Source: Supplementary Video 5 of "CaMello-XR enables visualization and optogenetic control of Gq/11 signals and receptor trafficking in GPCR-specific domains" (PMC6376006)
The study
The authors build light-activated receptors that carry a calcium sensor and, in one version, the C-terminal tail of the serotonin receptor 5-HT2A. They ask whether where a receptor sits in a neuron affects the calcium signals it triggers.

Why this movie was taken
It is the comparison with the full-length receptor, activated by a drug instead of by the light-activated constructs. Neurons in an organotypic slice culture of rat visual cortex were transfected with 5-HT2A receptor fused to the calcium sensor GCaMP6m (green, brighter when calcium rises; there is no red tag). The agonist TCB-2 (20 µM) is bath-applied; the exact frame of its arrival is not marked. CNQX and TTX are present to block network activity. Single confocal view, labelled 5-HT2A-R, recorded for about 90 s with images every 0.5 s according to the methods. No clock or scale bar is printed.

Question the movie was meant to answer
Does calcium change in neurons carrying this receptor during agonist application, and if so, where in the cell and with what time course?

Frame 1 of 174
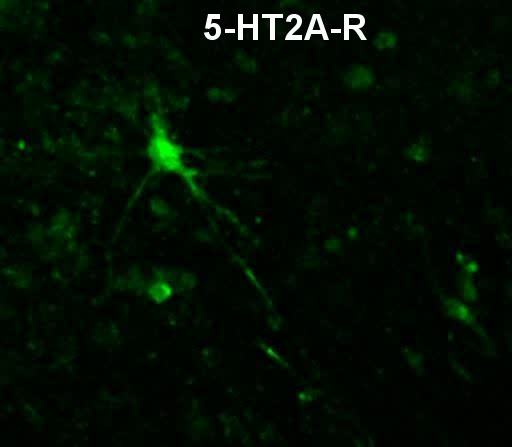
A cortical neuron expressing 5-HT2A receptor fused to GCaMP6m dominates this slice, and a single frame cannot show whether it is at rest or whether TCB-2 has already reached it. When agonist binds, 5-HT2A normally activates Gq/11, and phospholipase Cβ then cleaves PIP2 into diacylglycerol and IP3. IP3 opens receptors on the endoplasmic reticulum, releasing stored calcium, which pumps then clear. TTX blocks sodium spikes and CNQX blocks AMPA/kainate transmission, so a calcium rise here would more likely come from the receptor pathway than from network firing.

Because the sensor travels with the receptor, it reports calcium close to wherever receptor sits, including pools still inside the cell. The soma and the bases of its thick processes are brightest, and signal continues along a long process and a thinner neurite, so the fusion protein reaches well beyond the cell body, as native 5-HT2A does in cortical pyramidal neurons [PMC4098732]. The soma's brightness probably reflects abundant receptor and greater thickness as much as resting calcium. Two stretches far out on the long process are brighter than parts nearer the soma, so calcium may already be raised there; uneven receptor or focus would look the same, and with no red tag one frame cannot separate these. A dimmer cell with a process and a small round cell nearby offer possible comparisons.

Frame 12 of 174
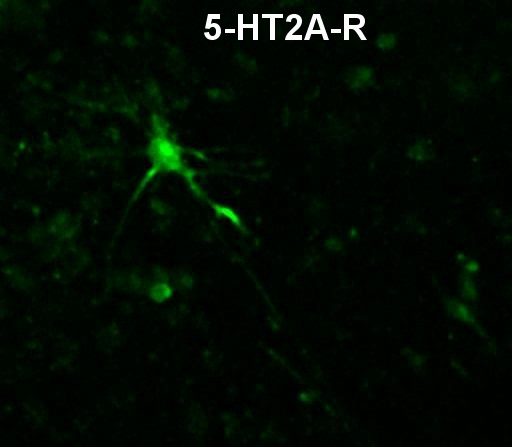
Calcium is rising in separate stretches of the neuron's dendrites, rather than as one cell-wide wave. Between frames 4 and 5, a hotspot flares partway along the thick dendrite, about fivefold. The signal then extends toward the soma and subsides, and a second flare appears slightly closer to the soma by frame 12. Meanwhile an upper dendrite brightens and fades, the base of the thin neurite climbs to about three times its starting level by frames 11 and 12, and the soma shows no matching rise.

Such local flares fit IP3-sensitized endoplasmic reticulum, where released calcium probably recruits neighbouring release channels until stores or channel inactivation limit it. Receptor transport would be too slow, and neighbouring cells do not brighten with the flares, which argues against a focus shift. Spontaneous release or calcium entry, including through NMDA receptors that CNQX spares, remains possible because TCB-2's arrival is unmarked.

The distal segments that were bright in the first frame have since lost most of their signal, so they were probably calcium events already under way when the recording began.

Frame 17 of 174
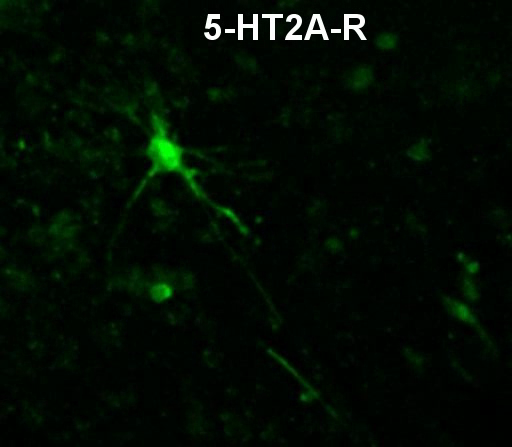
The dendritic hotspot is recovering while calcium rises farther out, so the neuron's compartments are still running on separate clocks. The flare in the thick dendrite is strongest at frames 12 and 13, then loses roughly two thirds of its rise by frame 17, while the stretch just beyond it brightens again and peaks at frame 16. Release probably moved outward as SERCA and plasma-membrane pumps cleared the first site, though diffusion could add to this and GCaMP6m's own slow decay stretches the apparent recovery.

Meanwhile a far distal segment brightens within about a second and stays raised along its outer part. The thin process between it and the soma remains dim, so I see no wave travelling outward; a separate local release or entry site is more likely. A short process beside the soma flares to more than three times its resting level at frame 14 and fades within a second, and the base of the thin neurite stays bright but is declining.

The soma only regains the few percent it lost at frame 12, when a neighbouring cell dimmed too, so it shows no response, although its centre is near the top of the display range. This staggered timing argues against a cell-wide spike, although it does not prove that TCB-2 is the trigger.

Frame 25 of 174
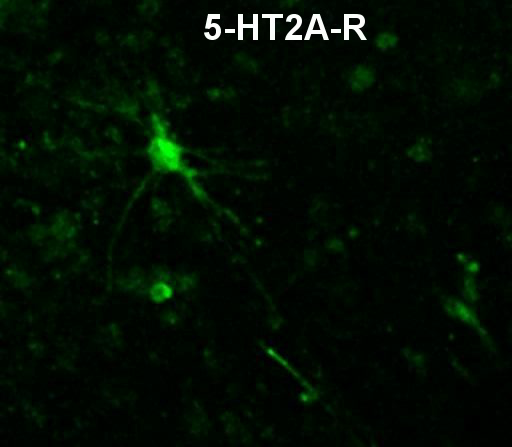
The thick dendrite's calcium transient is ending. Its hotspot still glows at frame 18, then fades over roughly three seconds to a faint trace, and nothing reignites there. The loss is gradual and in place, and the soma shows no matching change, as expected if pumps are clearing calcium locally after release has stopped. Some of that slow tail is probably GCaMP6m unbinding calcium.

The far distal segment behaves as two parts. Its outer stretch, although dim, stays at about three to four times the level it had before frame 13. Its soma-facing end falls back by frames 18 to 21, then rises more than fourfold from frame 22 to 25 and becomes the brightest point. Calcium therefore returns at one end of the process while it is still raised at the other, so a second local source near the soma-facing end is more likely than a signal arriving from the soma, especially as the thin process leading that way stays dim. Repeated calcium entry would look similar.

The base of the thin neurite completes its recovery by about frame 22. An upper dendrite looks clearer at frame 25, but dim neighbouring structures also change, so a slight focus shift may explain this.

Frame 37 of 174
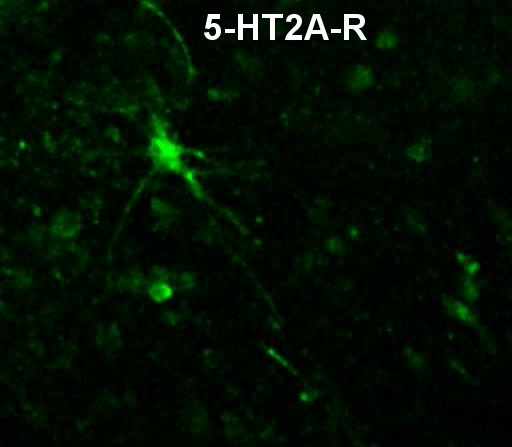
Calcium release now appears in a new compartment: a curved process beyond the upper side of the soma, almost invisible until about frame 33. A short stretch lights first, then signal extends both ways along the process within about two seconds, reaching a long, bright segment by frame 37. Spread from a middle point fits calcium recruiting neighbouring IP3 receptors better than a signal arriving from the soma, although local calcium entry could look similar. Its connection to this neuron is not visible, so it may belong to another expressing cell.

A spot at the base of the thick dendrite also flares by frame 33 and stays raised, while a short process beside the soma brightens at frame 37. The soma shows no matching jump.

The far distal segment meanwhile fades over several seconds, mostly from its outer part, leaving its soma-facing end brightest, as expected if calcium is being cleared after its second event. Activity is still shifting between sites, but the onset of TCB-2 action remains unresolved.

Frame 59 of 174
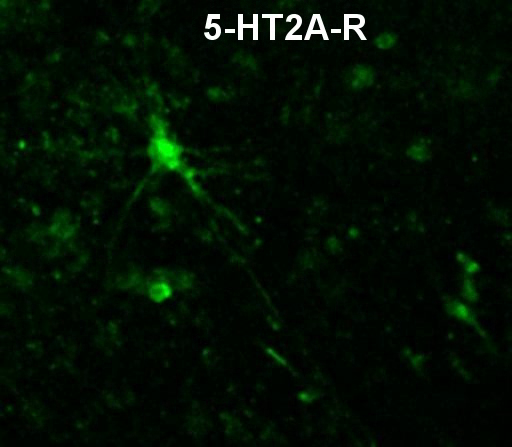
The neuron clears calcium from several sites and then rests briefly, before one compact site fires on the other side of the soma. The curved process keeps its signal until about frame 40, with its lower end extending a little nearer the soma, then loses nearly all of it by frame 44. The short process beside the soma peaks at frame 38 and falls back within a second. The thick dendrite's base stays raised much longer, until about frame 46, some seven seconds in all, so release or entry probably persisted there while pumps kept it in check. The soma shows no matching rise.

From about frame 48 to 53 I see no clear flare, probably because pumps outpace release while IP3 receptors recover or stores refill; a pause between spontaneous events would look the same. Then a spot on the soma's far side from the fine side processes brightens about threefold at frames 55 and 56 and is nearly back to rest by frame 58. It lies in line with a faint process running toward the soma, so it may belong to this neuron, but a neighbouring process is equally possible. Nothing here marks TCB-2's arrival.

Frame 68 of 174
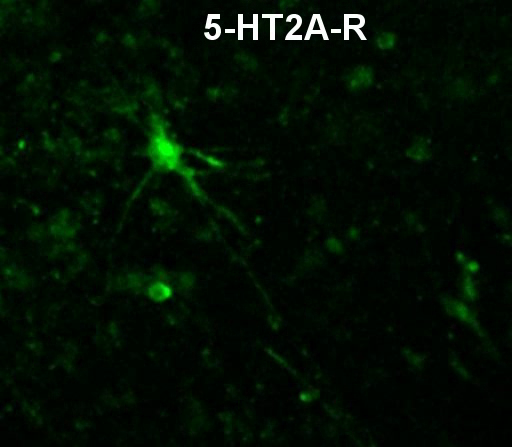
The neuron's pause gives way to new local calcium events. The outer end of the thick dendrite roughly doubles at frames 60 and 61 and settles by frame 63, a small release that does not spread. A stronger transient then starts in the short process beside the soma. That process is barely visible at frame 65, lights up at frame 66 and keeps brightening to frame 68, about fivefold. Signal spans much of the stretch toward the soma but peaks partway out, while the soma and the neighbouring thick dendrite show no matching rise. A source within the process, probably IP3 receptors recruiting one another, therefore fits better than calcium spilling out of the soma; local entry through membrane channels remains possible.

The same process flared at frames 14 and 38, but those events were centred nearer the soma, so it probably contains more than one stretch able to release calcium rather than a single recovering site. These isolated events do not reveal when TCB-2 acts.

The far distal segment's soma-facing end loses about half its signal between frames 63 and 67. Clearance would fit, but it flickers between neighbouring frames, so focus probably contributes.

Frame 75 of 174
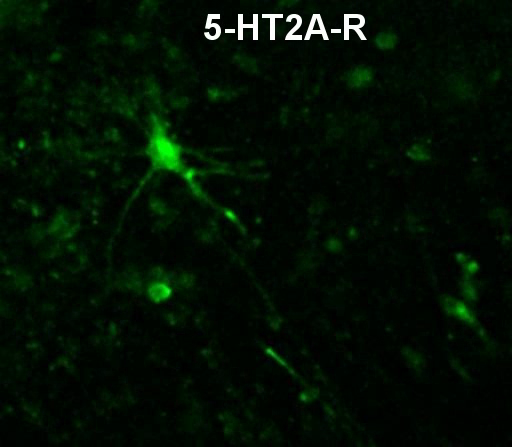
Calcium activity moves back from the short process beside the soma into the thick dendrite. The short process dims by frame 70, partly recovers, then flares again by frame 73, now with signal reaching farther out, and is nearly dark by frame 75. Refiring within about two seconds suggests that its stores were not emptied and that release channels reopened quickly, although pulsed calcium entry could do the same.

As it fades, the thick dendrite's base brightens over frames 74 and 75, and a compact hotspot appears farther along, absent one frame earlier. The stretch between them stays dimmer, so two local sources fit better than a wave from the soma, which shows no clear rise. The hotspot lies in the stretch that fired early on, so that region has probably recovered its ability to release calcium.

The far distal segment's soma-facing end also brightens progressively from about frame 71, probably a further local rise. The separate dim cell's body brightens at frame 75, but one frame cannot distinguish calcium from focus. Activity is clustering again, without identifying TCB-2 as the cause.

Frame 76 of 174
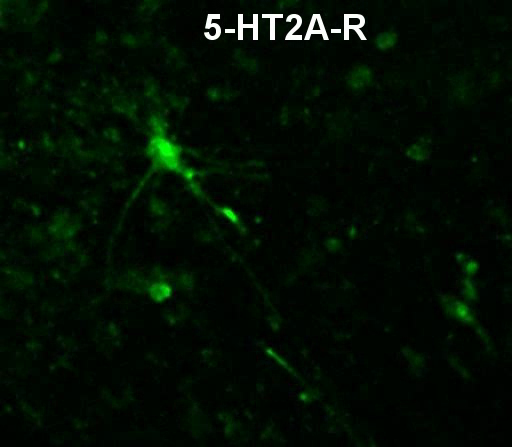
The hotspot in the thick dendrite is still growing, so calcium release there is outpacing clearance. Half a second after it appeared, it is brighter and has lengthened in both directions along the dendrite, a little more toward the soma. It still occupies only a short stretch. Released calcium is probably recruiting neighbouring IP3 receptors, while buffers and pumps limit the spread, although local entry through membrane channels could produce the same pattern.

The base of the dendrite does not join in: it stays bright but dims slightly, and the stretch between the two sites remains faint. That supports the earlier reading of two local sources. The soma and its fine side processes also look slightly dimmer. A small focus change may explain that, but it would not brighten the hotspot alone.

The separate cell's body has fallen back, so its brightening at frame 75 was probably flicker. The distal segment is essentially unchanged.

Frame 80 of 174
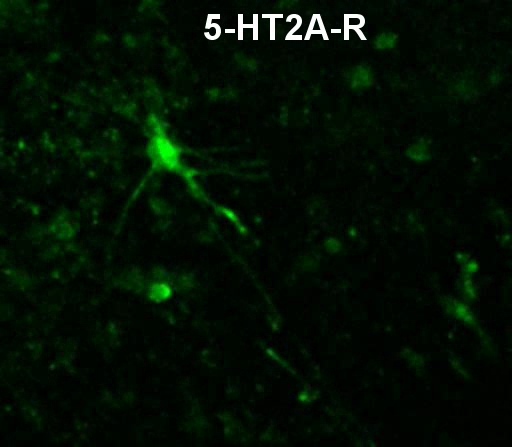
Calcium in the thick dendrite is now spreading away from the soma while the original hotspot begins to recover. Signal reaches farther outward along the dendrite by frames 77 and 78, then the hotspot's centre weakens over the next second, leaving a second bright point at its outer end by frame 80. That point holds its signal as the centre fades, so release probably recruited channels there rather than calcium merely diffusing outward and diluting. Local entry, or a receptor-rich or thicker spot, could also explain it.

The spot at the dendrite's base loses its calcium signal over the same two seconds, without passing it to the hotspot. The far distal segment also dims, probably as its latest rise is cleared.

The soma and its fine side processes look brighter and clearer at frame 80, while the thin neurite's far end fades. Such opposite changes suit a slight focus shift, so I would not yet call this a somatic response.

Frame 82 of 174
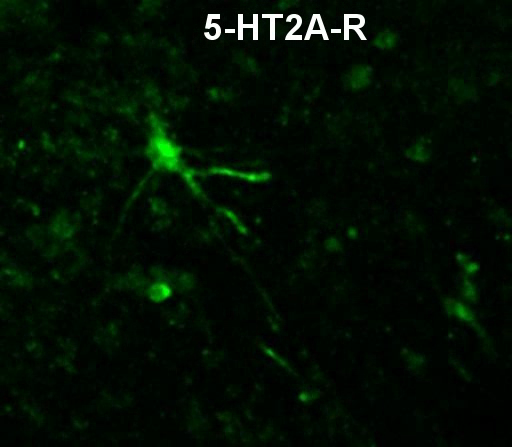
Calcium release has jumped to one of the fine processes beside the soma, just as the thick dendrite begins to recover. The process is barely visible at frame 80. Half a second later its middle and outer stretch is bright, and by frame 82 the signal is stronger and reaches both the visible far end and most of the way back toward the soma. The innermost stretch lights last and stays dimmer, so calcium is not spilling out of the soma. A source within the process, probably IP3 receptors recruiting one another in both directions, fits better, although local calcium entry could also start it. The side processes next to it stay faint or dim, which rules out focus as the cause.

In the thick dendrite, the outer end peaks at frame 81 while the original hotspot fades, then weakens too, as expected if release moved outward and pumps are now catching up. The soma is no brighter, so its clearer look at frame 80 was probably focus.

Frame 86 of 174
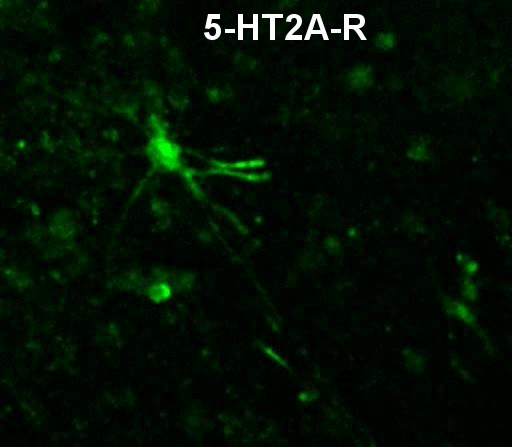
Calcium release now starts in a second fine process, running just beside the one that fired at frame 82. This neighbour is only a faint trace through frame 84. A short stretch partway out brightens at frame 85, and half a second later its whole outer part is about six times brighter, with signal reaching back to where the short process that fired at frame 73 meets or crosses this pair. Signal stops there: the stretch next to the soma stays dim and the soma shows no matching rise. Calcium therefore seems to start within the process and spread both ways, probably by IP3 receptors recruiting one another, though local entry remains possible.

Because the fine processes overlap at that point, the short process may be the inner part of one of them; if so, its inner and outer stretches fire separately. The first process fades only gradually over these two seconds and is still lit. Calcium is unlikely to have passed between the two through the soma. A shared local trigger, such as transmitter released nearby, contact where they overlap, or chance could explain the close timing.

The thick dendrite keeps falling through frames 82 to 85 and does not refire, so clearance there has overtaken release.

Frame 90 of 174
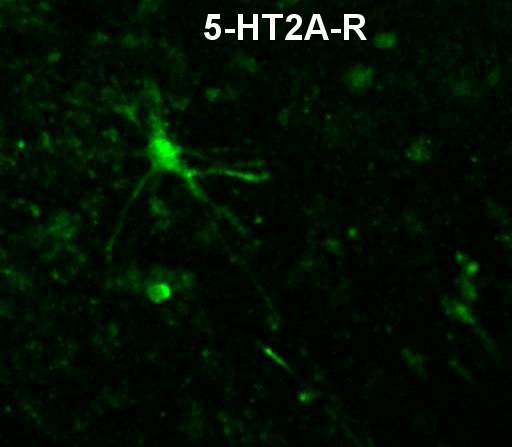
The two neighbouring side processes now recover at very different speeds. The one that fired second loses most of its signal within about a second, its tip holding out longest, and is a faint trace by frame 89. The one that fired first still glows along its outer half at frame 90, some four seconds after its flare. Both carry the same sensor, so GCaMP6m's slow unbinding alone is unlikely to explain the longer signal. Continued release or entry, or weaker clearance by pumps, is more likely there, although a larger calcium load would also prolong it.

A new site appears near the far end of the thin neurite, where a spot more than doubles at frame 89 and stays raised at frame 90. The neurite nearer the soma does not brighten, so this is probably a local calcium rise. An oblique branch above the soma also brightens by about two thirds at frame 90; that could be another local event, though focus could contribute. The soma-facing end of the far distal segment has been climbing since about frame 80 and is now roughly twice as bright, while the small bright body beyond it hardly changes, which favours calcium over focus. The thick dendrite stays low, and the soma still shows no matching rise.

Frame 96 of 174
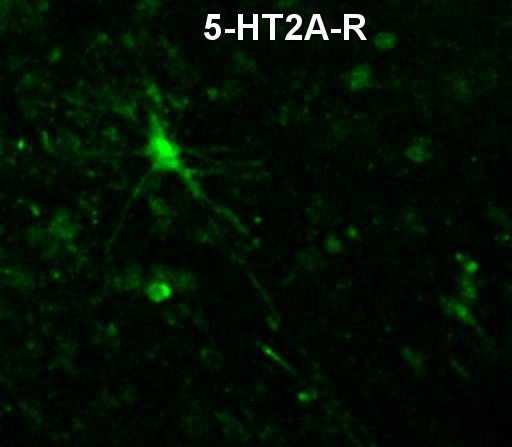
Calcium is now cleared from the last active side process, while other sites remain active. The process that fired first stays bright through frame 91, then loses most of its signal over the next second and is a faint trace by frame 94. This late fall is about as fast as its neighbour's, so weak pumping is a less likely reason for its longer signal. Continued release or entry probably held calcium up, and pumps cleared it once that source stopped. The soma shows no matching change, so the event stayed local.

The spot near the thin neurite's far end peaks at frame 91, at about three times its resting level, and fades by frame 94. The neurite nearer the soma stays level, so this is probably a brief local calcium rise, although an oblique branch above the soma brightens and fades alongside it.

Two other compartments carry the activity on. The outer part of the soma's upper process nearly doubles by frames 94 and 95, while its base next to the soma does not. The far distal segment's soma-facing end reaches its brightest at frames 92 to 94, then starts to dim. Neither event identifies TCB-2's arrival.

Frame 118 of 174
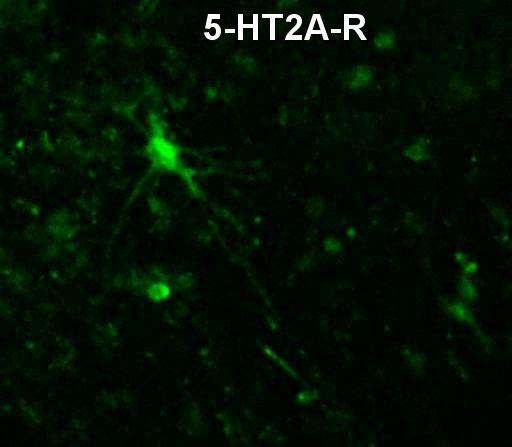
Calcium stays raised in the outer part of the soma's upper process for much of this interval. That stretch, already bright at frame 96, reaches nearly three times its resting level at frame 106, then drops sharply and is back to rest by about frame 112, roughly eight seconds after it first rose. The process base next to the soma does not follow, so a local source there, probably repeated IP3-driven release or sustained entry, fits better than calcium from the soma. A second short stretch farther out along the same line flares more than threefold at frames 97 and 98 and is gone a second later, so two parts of what is probably one process run on different clocks.

The far distal segment loses most of its signal at frame 97 and regains much of it by about frame 103. A fall that abrupt may include focus, but the small bright body beside it does not vanish with it, so calcium clearance and renewed release are likely contributors.

The fine side processes, the thick dendrite and the thin neurite stay at rest, and from about frame 112 to 118 I see no discrete flare. The soma shows no clear rise. Activity is therefore still local and intermittent, without a sustained cell-wide response to TCB-2.

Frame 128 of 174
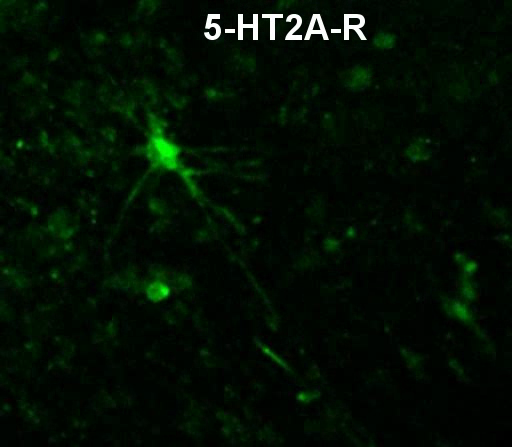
Calcium release starts in the uppermost fine side process, far out from the soma. Its outer part is barely visible at frame 121, shows a compact bright spot at frame 122, and reaches about five times its resting level by frame 124. By then the signal has spread both ways along the process, outward beyond the spot and inward over much of its length. It is largely gone by frame 126, so the event lasts about two seconds. The soma and the neighbouring side processes show no comparable change, so focus is not the cause. A source within the process fits best, probably IP3 receptors recruiting their neighbours until pumps catch up; brief calcium entry could start it too. This process had shown no clear event before, so it adds another compartment able to fire by itself.

The soma-facing end of the far distal segment stays well above its lowest level throughout, without a sharp flare, so calcium there is probably held up for many seconds. The thick dendrite and thin neurite show no discrete transient. The soma shows no sustained rise. Nothing here indicates a cell-wide response or identifies when TCB-2 acts.

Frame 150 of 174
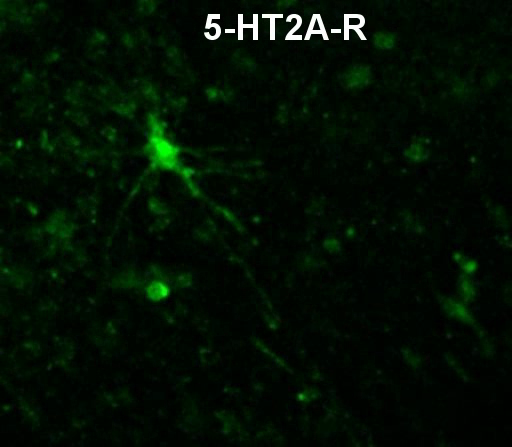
The neuron fires a series of brief local calcium events, still without a sustained rise in its soma. The spot on the soma's far side from the fine side processes flashes at frame 131, then flares nearly fourfold at frames 134 and 135 and is almost back to rest by frame 136. It is the site that fired at frames 55 and 56, so it is probably a favoured release or entry site, in this neuron or a neighbouring process.

The thin neurite's far end brightens at the same time and peaks at frame 136 at nearly three times its resting level. By frames 137 to 139 the signal is stronger nearer the soma, so calcium release may have moved inward, although two separate sites are possible.

The thick dendrite's middle stretch roughly doubles at frames 144 and 145, eases, and doubles again at frame 148. This is weaker than its early flares but in the same place. Short rises in the soma's upper process and an oblique branch fall between frames 143 and 146.

The far distal segment loses most of its signal from frame 132 to 146, while the small bright body beyond it changes little, so calcium is probably being cleared after a long elevation. Events remain separate, without a visible cell-wide response to TCB-2.

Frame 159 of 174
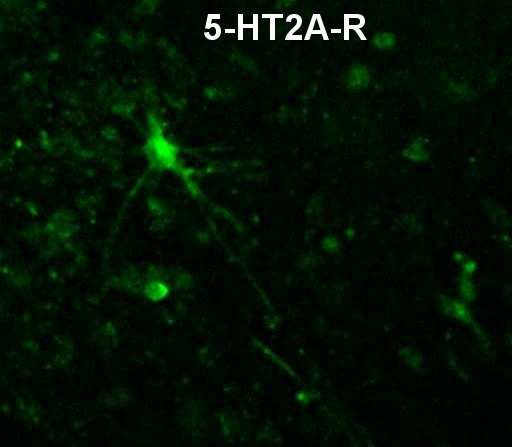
Calcium in the thick dendrite's middle stretch is being cleared after its flare at frame 148. The stretch stays modestly bright through frame 153 and is back to rest by about frame 156, a slower fall than after the brighter early flares, so some release or entry may have continued. A slight focus change may add to this, because the thin strand beside it becomes clearer as it fades.

A new, small event begins on one of the fine side processes, close to the thick dendrite's base. A compact spot there nearly doubles by frames 158 and 159, and a fainter one appears farther out on the neighbouring process. The soma and the dendrite's base show no matching rise, so these are probably local releases, too small to recruit the rest of the process.

By frame 159 the thin strand can be followed from near the thick dendrite's base outward, while the hotspot-bearing stretch veers off to one side. They may be two branches, or overlapping processes. The far distal segment begins beside the strand's end rather than in line with it, so it may be another process again, which would explain why flares near the soma never travel to it. TCB-2 still has no identifiable effect.

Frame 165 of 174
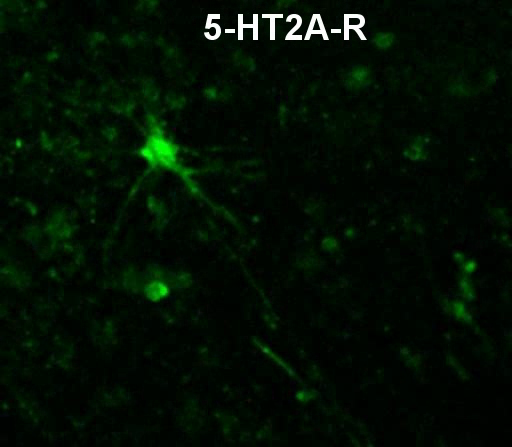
The neuron shows a calcium rise at the edge of its soma, on the side away from the fine side processes. That edge, probably the base of a process, is unremarkable at frame 164 and more than doubles to a bright bulge at frame 165. A second earlier, at frame 163, the spot farther out on that side, which also fired at frames 55 and 134, flares again for about half a second. It lies roughly in line with the bulge, so both may belong to one process. If so, the dim stretch between them suits two separate release or entry sites better than one travelling wave.

The bulge has lasted only one frame so far. Neighbouring cells and the rest of the soma's outline do not brighten with it, which favours local calcium over a focus shift.

The small spot on a fine side process near the thick dendrite's base is strongest at frame 161, at about twice its resting level, and fades over the next second without spreading along the process. The far distal segment recovers part of its signal from about frame 160. Activity is thus spread over several sites but stays local, so this is not a cell-wide response, and TCB-2's role remains unresolved.

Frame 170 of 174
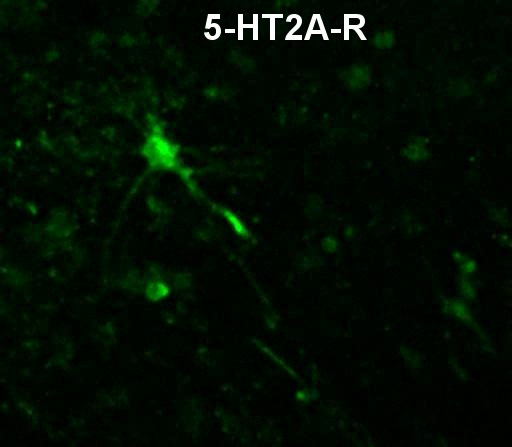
The thick dendrite fires strongly again, in the stretch that flared earlier. That stretch is only a faint trace through frame 168. A compact hotspot appears at its outer end at frame 169, about fivefold, and half a second later it is longer, with most of the new signal on its soma-facing side. The spread stops well short of the dendrite's base, and the soma shows no matching rise, so calcium starts within the dendrite. The outer end last fired this strongly near frame 81, over 40 seconds ago, and the middle stretch fired weakly about ten seconds ago. IP3 receptors are probably recruiting neighbours again, although local calcium entry could produce this too. The direction, outer end first, repeats the opening event at frame 5 and reverses that of frames 75 to 81, so release can start at more than one point in this favoured stretch.

The thin strand stays dim, which supports reading it as a separate branch or an overlapping process. The bulge at the soma's edge shrinks unevenly over about two seconds, as expected for a local calcium rise being cleared. It stays at that edge, so the soma as a whole still does not respond. Isolated flares like these do not show when TCB-2 acts.

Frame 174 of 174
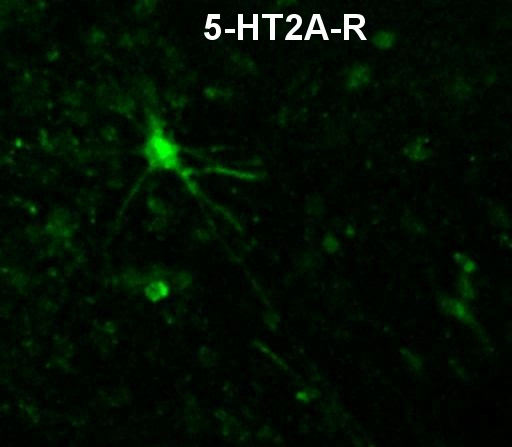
The calcium transient in the thick dendrite ends quickly, and one of the fine side processes takes over. The hotspot loses much of its signal by frame 171 and is a faint trace by 173, faster than the early flare there, so release was probably brief and pumps cleared a small load. The side process is barely visible at 171, then its outer stretch lights up by 172 and stays bright to the end. Its inner stretch, leading toward the thick dendrite's base, stays dimmer. The base and soma show no matching rise, so a source within the process, probably IP3-driven release but possibly local entry, fits better than a wave from the hotspot.

Two strands now diverge beyond the thick dendrite's base, supporting separate branches or overlapping processes.

Across the movie, calcium rises briefly and repeatedly at favoured sites in the processes, without a sustained somatic or cell-wide response. Activity was already present at the start, so this recording alone cannot attribute it to TCB-2.

